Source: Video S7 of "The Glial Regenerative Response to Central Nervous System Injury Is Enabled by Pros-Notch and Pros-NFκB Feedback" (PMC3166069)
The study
The authors dissect the ventral nerve cord (VNC) out of Drosophila larvae (96 h after egg laying unless stated otherwise), stab it from the dorsal side into the neuropile (axon bundles and Interface Glia) with a fine tungsten needle, keep it in culture, and test how genes acting in glia, including Notch and Prospero, affect what follows.

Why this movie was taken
It is one of a set comparing stabbed VNCs of different genotypes. Here glia express NotchICD, the active intracellular part of Notch, under repoGAL4 (UASDsRed/+; G9/+; repoGAL4/UASNotchICDmyc). Three panels show the same view: left, merge (axons green, glia magenta); middle, G9-GFP protein trap labelling all CNS axons, in grey; right, repoGAL4-driven DsRed labelling all glia except midline glia, in grey. Confocal, 20x lens with 4x zoom, at 25°C; longitudinal view, anterior up. The printed clock runs from 0 h to 21 h after stabbing; 22 frames, so probably about 1 h apart. No scale bar is visible.

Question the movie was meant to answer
When glia express NotchICD, what happens over time to the stab wound, the axons and the glia?

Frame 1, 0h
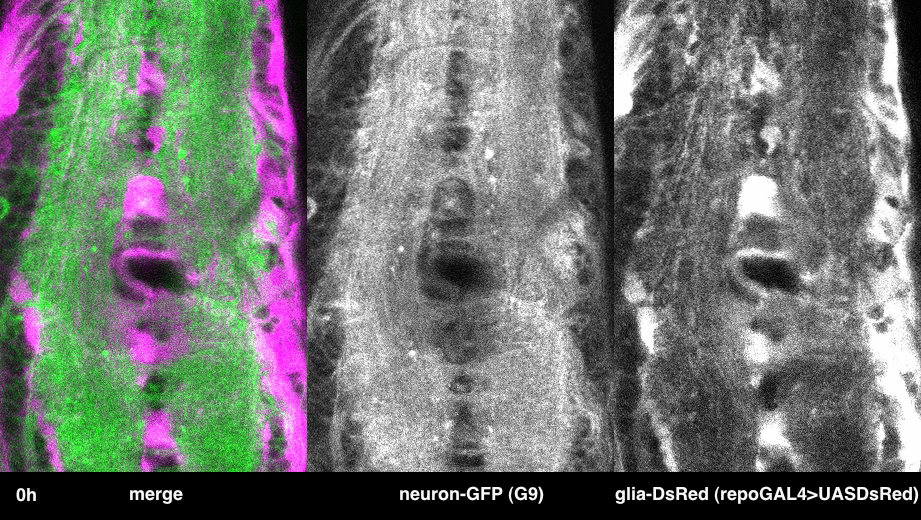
The larval nerve cord has been stabbed through its neuropile, the central core where axons run lengthwise in bundles and cross between the two sides. Interface Glia normally wrap and infiltrate this core, supporting axons and synapses, while cortex and surface glia enclose the neuronal cell bodies outside it. Here G9-GFP shows long, mostly continuous axon tracts flanking the midline, and repo-driven DsRed shows strong glia at the lateral margins, where unlabelled round spaces are probably neuronal somata, plus blocks of glia spaced along the midline.

The likely wound is the deep cavity at the midline, empty of both axons and glia. Neighbouring axons bend around it, and a thin glial rim partly lines it. That rim could be glial membrane displaced by the needle or an early response; one frame cannot say. Diffuse glial signal just posterior to the cavity may mark disturbed tissue. Smaller midline gaps recur along the cord, so they are probably normal, including sites of midline glia, which repo does not label.

In other work, fly glia clear axonal debris, and Notch influences glial fate and proliferation. This experiment asks whether constitutively active Notch in glia changes their response enough to alter whether the cavity enlarges, persists or is refilled by glia and axons.

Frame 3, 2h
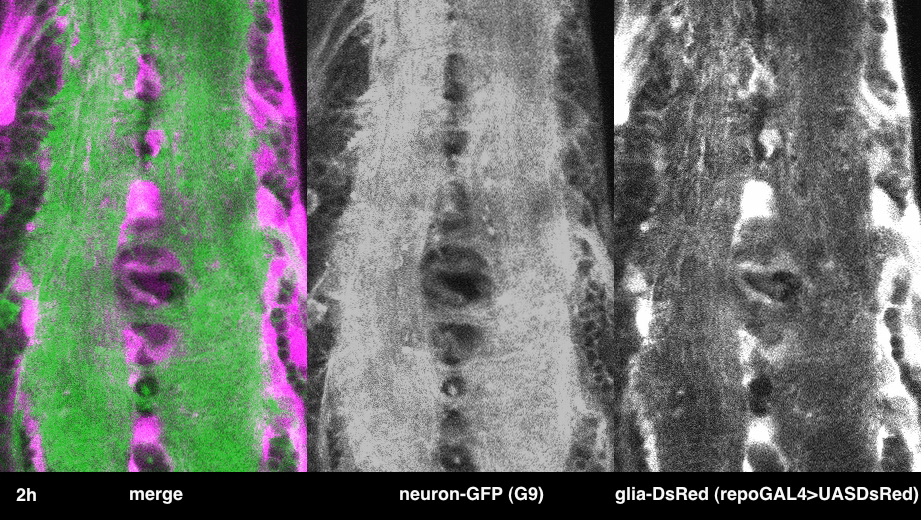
Glial signal enters the wound cavity while the axon-poor wound around it stays nearly as large. By 1 h the glia-free space has narrowed between its rims, and by 2 h weak DsRed occupies much of what was a black hole, leaving a pocket less than half its starting size. The area lacking G9 changes by only about a tenth, so the axonal lesion itself has not started to close. Existing glia are probably spreading thin processes inward; this is too early for glial proliferation to be the likely cause. The posterior cord also slides sideways over these two hours, so a change of plane could bring the cavity's glial wall into view, and filling is not yet certain.

G9-GFP remains low in the cavity and in the glia-containing tissue just anterior to it, so axons have not regrown there. Posteriorly, the diffuse glial haze has resolved into a cup around a second axon-poor space, with a band of axons now clear between the two. This may be disturbed neuropile settling back around a commissure. The long tracts on either side stay continuous, and the wound has not visibly spread into them.

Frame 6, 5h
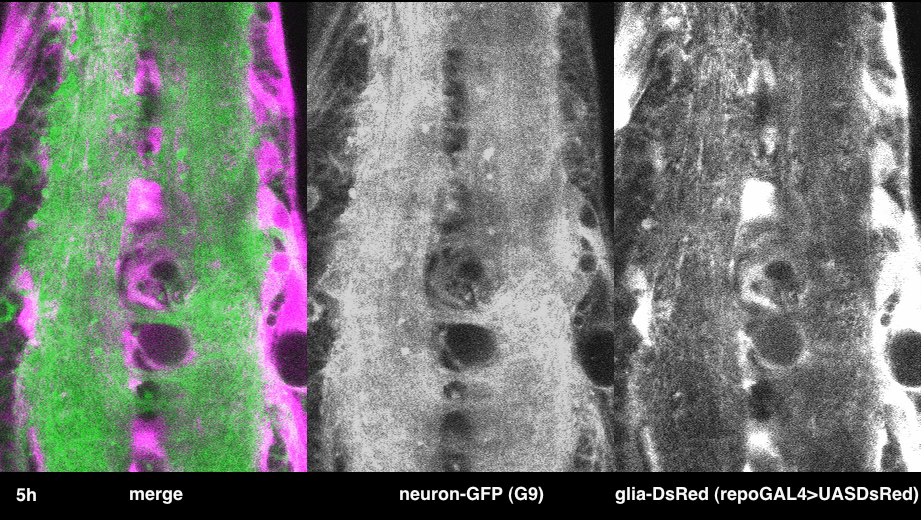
The injured cord does two opposite things by 5 h: the original wound begins to contract while new vacuoles swell nearby. The axon-poor wound holds its size through 4 h and first loses area, about a fifth, between 4 and 5 h. Within it, the glial rim thickens into a crescent along one flank, and the glia-free pocket draws into a rounded hole on the other side. Some G9-GFP strands and specks now lie inside. They could be displaced axons, early ingrowth or debris, so they are not yet evidence of regrowth.

Just posterior, the axon-poor space enlarges steadily from 2 h into a smooth sphere edged by thin glia, and a second sphere expands within the lateral glia. This corrects my reading of the posterior space as settling neuropile. Round, taut outlines suggest fluid accumulating under pressure, probably from failed ion and water balance after injury or in culture. Faint DsRed inside the posterior vacuole could mean a swollen glial compartment, or out-of-focus light. Axons between the two midline spaces remain as a band, apparently displaced rather than severed. Whether NotchICD contributes cannot be judged from this cord alone.

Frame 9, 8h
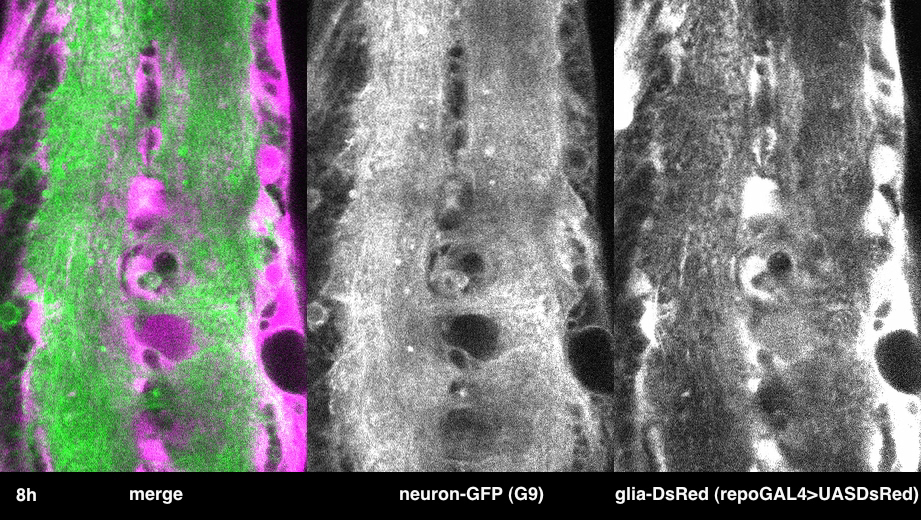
Glial label now fills the posterior vacuole while axons stay out, and the original wound contracts clearly. The vacuole's interior DsRed rises through 7 h and exceeds the surrounding neuropile by about a quarter at 8 h, yet G9-GFP stays low. The lateral vacuole stays dark for DsRed and is still slightly enlarging, so general blur or brightening is an unlikely cause. The even, structureless signal fits soluble DsRed inside a swollen glial process, or leaked from damaged glia into the fluid; glial cells moving in would probably look less uniform. The midline sphere peaks at 7 h, then becomes smaller and angular by 8 h, suggesting that pressure is easing there.

In the original wound, the most axon-poor area falls by about half between 5 and 8 h as the glial crescent persists and G9 rises in the space it cups, while a small round hole free of glia remains to one side. The G9-positive specks give way to a rounded body held in the crescent. This looks more like axonal debris, perhaps being engulfed, or a swollen axon fragment than ingrowing axons, although engulfment is not directly shown. The flanking tracts remain continuous.

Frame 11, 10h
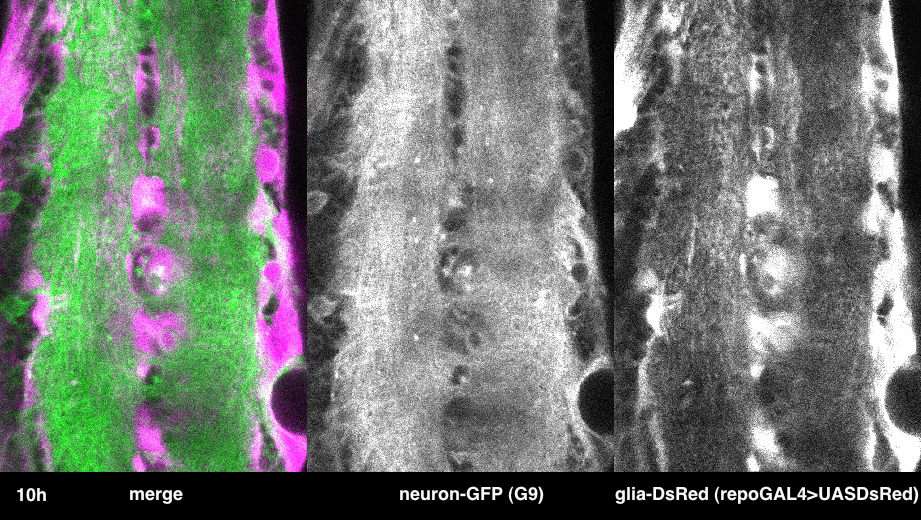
The midline spaces close abruptly, and glia occupy both sites. The posterior vacuole collapses within one hour: by 9 h its smooth interior is replaced by compact, strongly DsRed-positive glia around a small pocket, and by 10 h by a patchy glial mass. As it collapses, the midline cord behind it moves forward toward the wound while the anterior cord stays still, so tissue is drawn in and the change is not just a shift of focus. That speed suggests fluid draining or being reabsorbed, with glia recoiling inward, rather than proliferation. Concentration of the diffuse DsRed fits a swollen glial process shrinking better than simple leakage. Glia invading the vacuole is the alternative; in crushed larval cords, glial processes fill neuropile holes (PMC5004445).

In the original wound, the dark hole narrows to a slit at 9 h and is gone by 10 h, leaving a rounded glial mass. Axons are still sparse in an arc around it, where glial signal is at neuropile level. Bright G9 fragments overlap the glial signal, strengthening the case for axonal debris held or engulfed by glia, though uptake is unproven. G9 rises at the posterior site but stays patchy, consistent with displaced axons settling back; regrowth is not shown. The lateral vacuole persists, shifted posteriorly, so pressure relief is local.

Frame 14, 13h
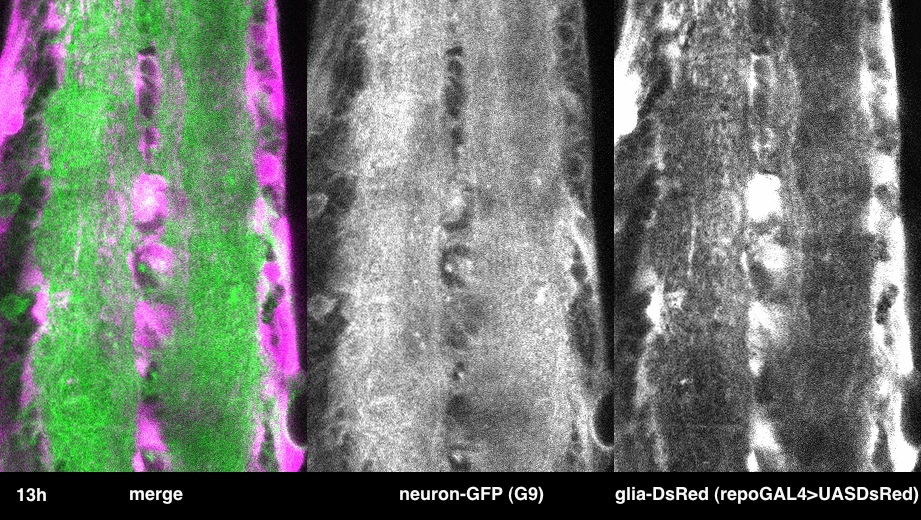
The injured midline has moved from rapid collapse to slow consolidation. At the original wound, the rounded axon-poor area contracts gradually and its glia draw into a compact DsRed-rich patch against one side. On the side they leave, glial signal falls below neuropile level, so an axon-poor crescent becomes low in both markers. It lies opposite the hole that closed by 10 h, so this looks like space uncovered by retracting glia rather than a remnant of that hole. The scattered G9 fragments dwindle, leaving one bright spot at the edge of the glia and fainter signal beneath them. The loss fits debris being compacted or cleared, although specks leaving the focal plane would look similar.

At the posterior site, the collapsed glia stay condensed and G9 evens out as the small dark holes fade. It remains about a third below the neuropile. Displaced axons are probably settling back around the glia, since no growing axon tips are visible. G9 also rises within the glial block just anterior to the wound; this could be axonal material or signal from another depth.

No glial division is visible. The lateral vacuole slides mostly out of view, so its shrinkage cannot be judged. The flanking tracts stay continuous.

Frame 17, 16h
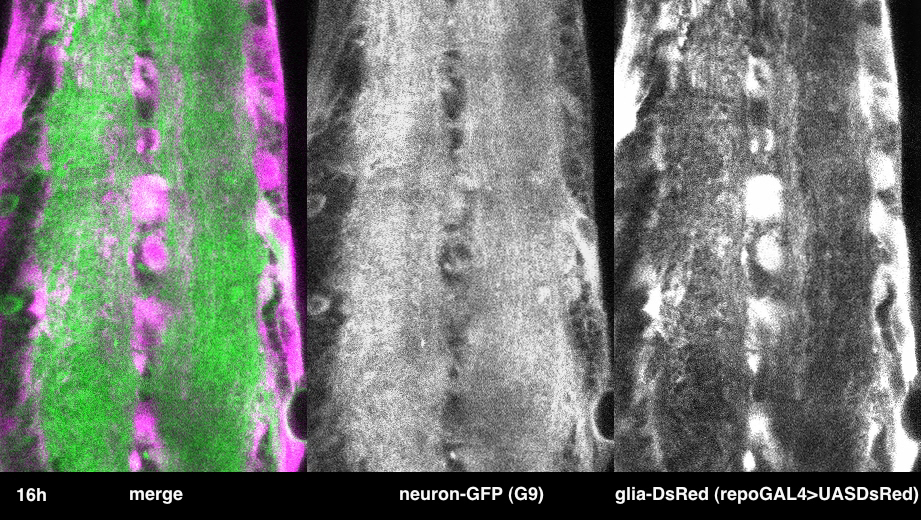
The injury site is consolidating slowly, with glia compacting rather than spreading and axons not refilling the remaining gap. In the original wound, the irregular DsRed-rich patch rounds up between 13 and 16 h into a smooth, bright oval, bordered by a crescent low in both markers whose glial signal falls slightly further. This is probably a glial cell body or small cluster retracting its processes, perhaps around ingested material. Rounding before mitosis is possible, but no division follows here.

The bright G9 spot at the edge of this body stays in place at 16 h, somewhat weaker. Axonal material is therefore still held beside the glia after at least 6 h, and complete clearance is not shown. G9 also stays raised within the glial block just anterior.

The posterior glial mass stays condensed, and G9 there remains about a third below the neuropile, so axons have not refilled that site either. Between 15 and 16 h, glial texture becomes more mottled in the neuropile on one side, a thin process there fades and lateral cell outlines shift, all in a single step. That fits a small focal change better than remodelling; the rounding had begun by 14 h, so it is less likely to be an effect of that step. The long tracts remain continuous, so the damage has not visibly spread.

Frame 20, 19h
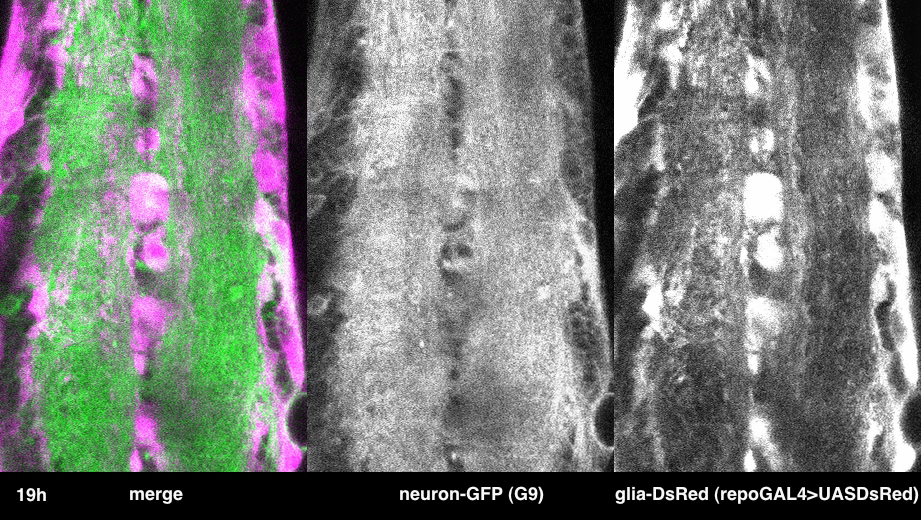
The wound has nearly stopped changing and remains incompletely repaired. Its compact glial body keeps its size and smooth oval outline and neither divides nor spreads between 16 and 19 h, making premitotic rounding less likely. The pocket low in both markers beside it persists almost unchanged, so these glia are not visibly sealing the remaining gap.

The G9 spot at the edge of the glial body stays in the same place throughout. From 18 h a second patch strengthens beside it, and by 19 h the two form a short bright band between small dark areas, partly overlapping the glial body. Retained axonal debris being rearranged by glia is a likely explanation, and displaced axons or material entering the focal plane are others. New axon ingrowth is possible, but no axon can be traced in from the tracts.

The posterior glial mass stays condensed, and the flanking tracts remain continuous. The thin glial process in the neuropile on one side, lost from view at 16 h, is partly visible again at 17 h and then faint. Its return argues for small changes in focus rather than extension.

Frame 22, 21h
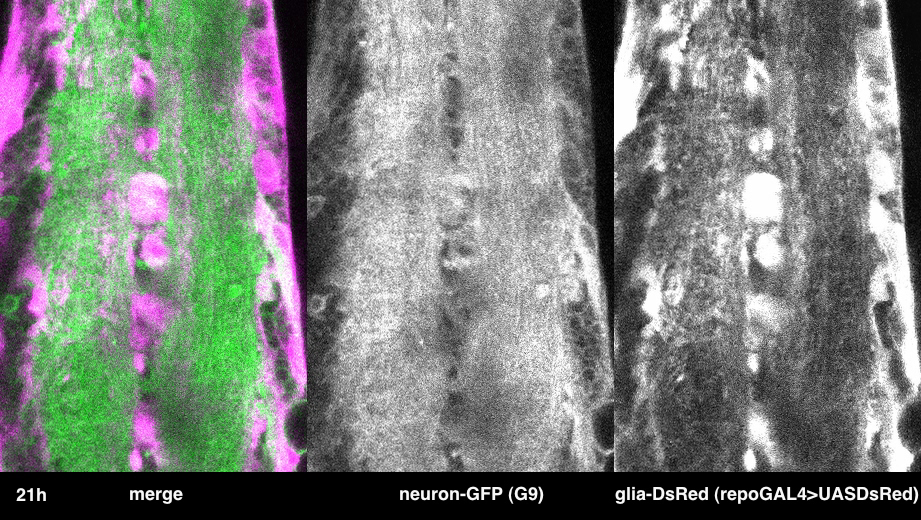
The injured cord has settled into a near-steady state: the large cavity is now a small residual pocket beside compact glia, and the flanking axon tracts remain continuous. The glial body in the wound neither divides nor sends processes across the pocket. The G9 band beside it widens and brightens from 19 to 21 h around a spot that has stayed in place for many hours, so axonal material is stably held there. No axon connects it to the tracts, and retained debris or displaced axons remain as plausible as ingrowth.

At the posterior site, the glial mass dims along its posterior part and becomes more wedge-shaped, while the glial block farther back keeps its brightness. G9 falls there too, so axons are not replacing the glia; local retraction or a slight change of depth could explain both.

Unlabelled midline glia could occupy so small a pocket, so lack of both markers does not prove an open hole. With NotchICD in glia, then, the wound contracts substantially without visible spread. Closure here seems to come from glial rearrangement and fluid loss, but cell numbers in one plane cannot exclude proliferation, and NotchICD's contribution needs controls.

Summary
In the larval nerve cord, glia wrap and infiltrate the axon-rich neuropile, so a stab disrupts both. At 0 h, the presumed wound is a midline cavity empty of axons and glia, partly rimmed by glia. Glial signal occupies much of the cavity by 2 h, but the axon-poor wound keeps its size through 4 h and contracts mainly between 5 and 11 h. Meanwhile an axon-poor space just posterior swells into a smooth vacuole, and another grows in the lateral glia, probably through failed fluid balance.

DsRed rises inside the posterior vacuole by 8 h. The vacuole peaks at 7 h and collapses between 8 and 9 h, drawing the cord behind it forward and leaving condensed glia by 10 h; fluid loss and glial recoil fit this speed better than proliferation. From 10 to 16 h the wound glia round into a compact body and most G9-positive fragments fade. One G9 spot stays beside that body from about 9 h to 21 h, and G9 around it strengthens from 18 h, untraceable to any tract. At the end, a small pocket remains, and the flanking axon tracts look continuous throughout.

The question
With NotchICD in glia, the wound shrinks substantially over 21 h, without an initial expansion or visible lasting spread. The most axon-poor part loses about nine tenths of its area. Vacuoles swell nearby, and the midline one collapses by 9-10 h. Glia occupy most of the injured midline and compact there, while the surrounding neuropile closes in and a small pocket low in both markers persists. The flanking tracts survive, but axon regrowth is not shown.

The movie answers the question partly. In a stabbed wild-type cord from the same study, the axon-poor wound grows by roughly half over 4 h, and round vacuoles appear within the lateral neuropile by 13 h; neither is seen here. Another wild-type cord still closes much of its wound by about 15 h, so closure alone is not specific to NotchICD. These are single cords with different stabs, and one confocal plane cannot count glia. Small focal changes occur, notably between 15 and 16 h, and no division is visible, although proliferation elsewhere remains possible. Attributing the difference to NotchICD needs repeated, matched cords.

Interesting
1. The posterior vacuole gains even DsRed before collapsing, whereas the lateral one stays dark and persists. Its fluid may lie inside a swollen glial process. I am moderately sure of the difference, less of its cause. Membrane-tagged glial reporters, an extracellular dye and z-stacks would locate the fluid; blocking glial ion transport would test the mechanism.

2. Most G9-positive fragments in the wound fade, but one stays at the edge of the glial body for about 12 h and signal beside it grows late. This could be axonal debris held by glia but not digested, or displaced axons. Its persistence is fairly certain; confidence in engulfment is low. Acidic-compartment dyes, loss of the engulfment receptor Draper in glia, and volume imaging would test it.

3. Wound glia round into an oval by 16 h and neither divide nor spread by 21 h. They might be retracting, loaded with debris, or held in a non-dividing state, which would be unexpected because Notch is described as promoting glial division in this tissue (PMC6419527). The shape change is fairly certain, its meaning is not. Nuclear glial markers, EdU or phospho-histone H3, and unstabbed NotchICD cords would help.

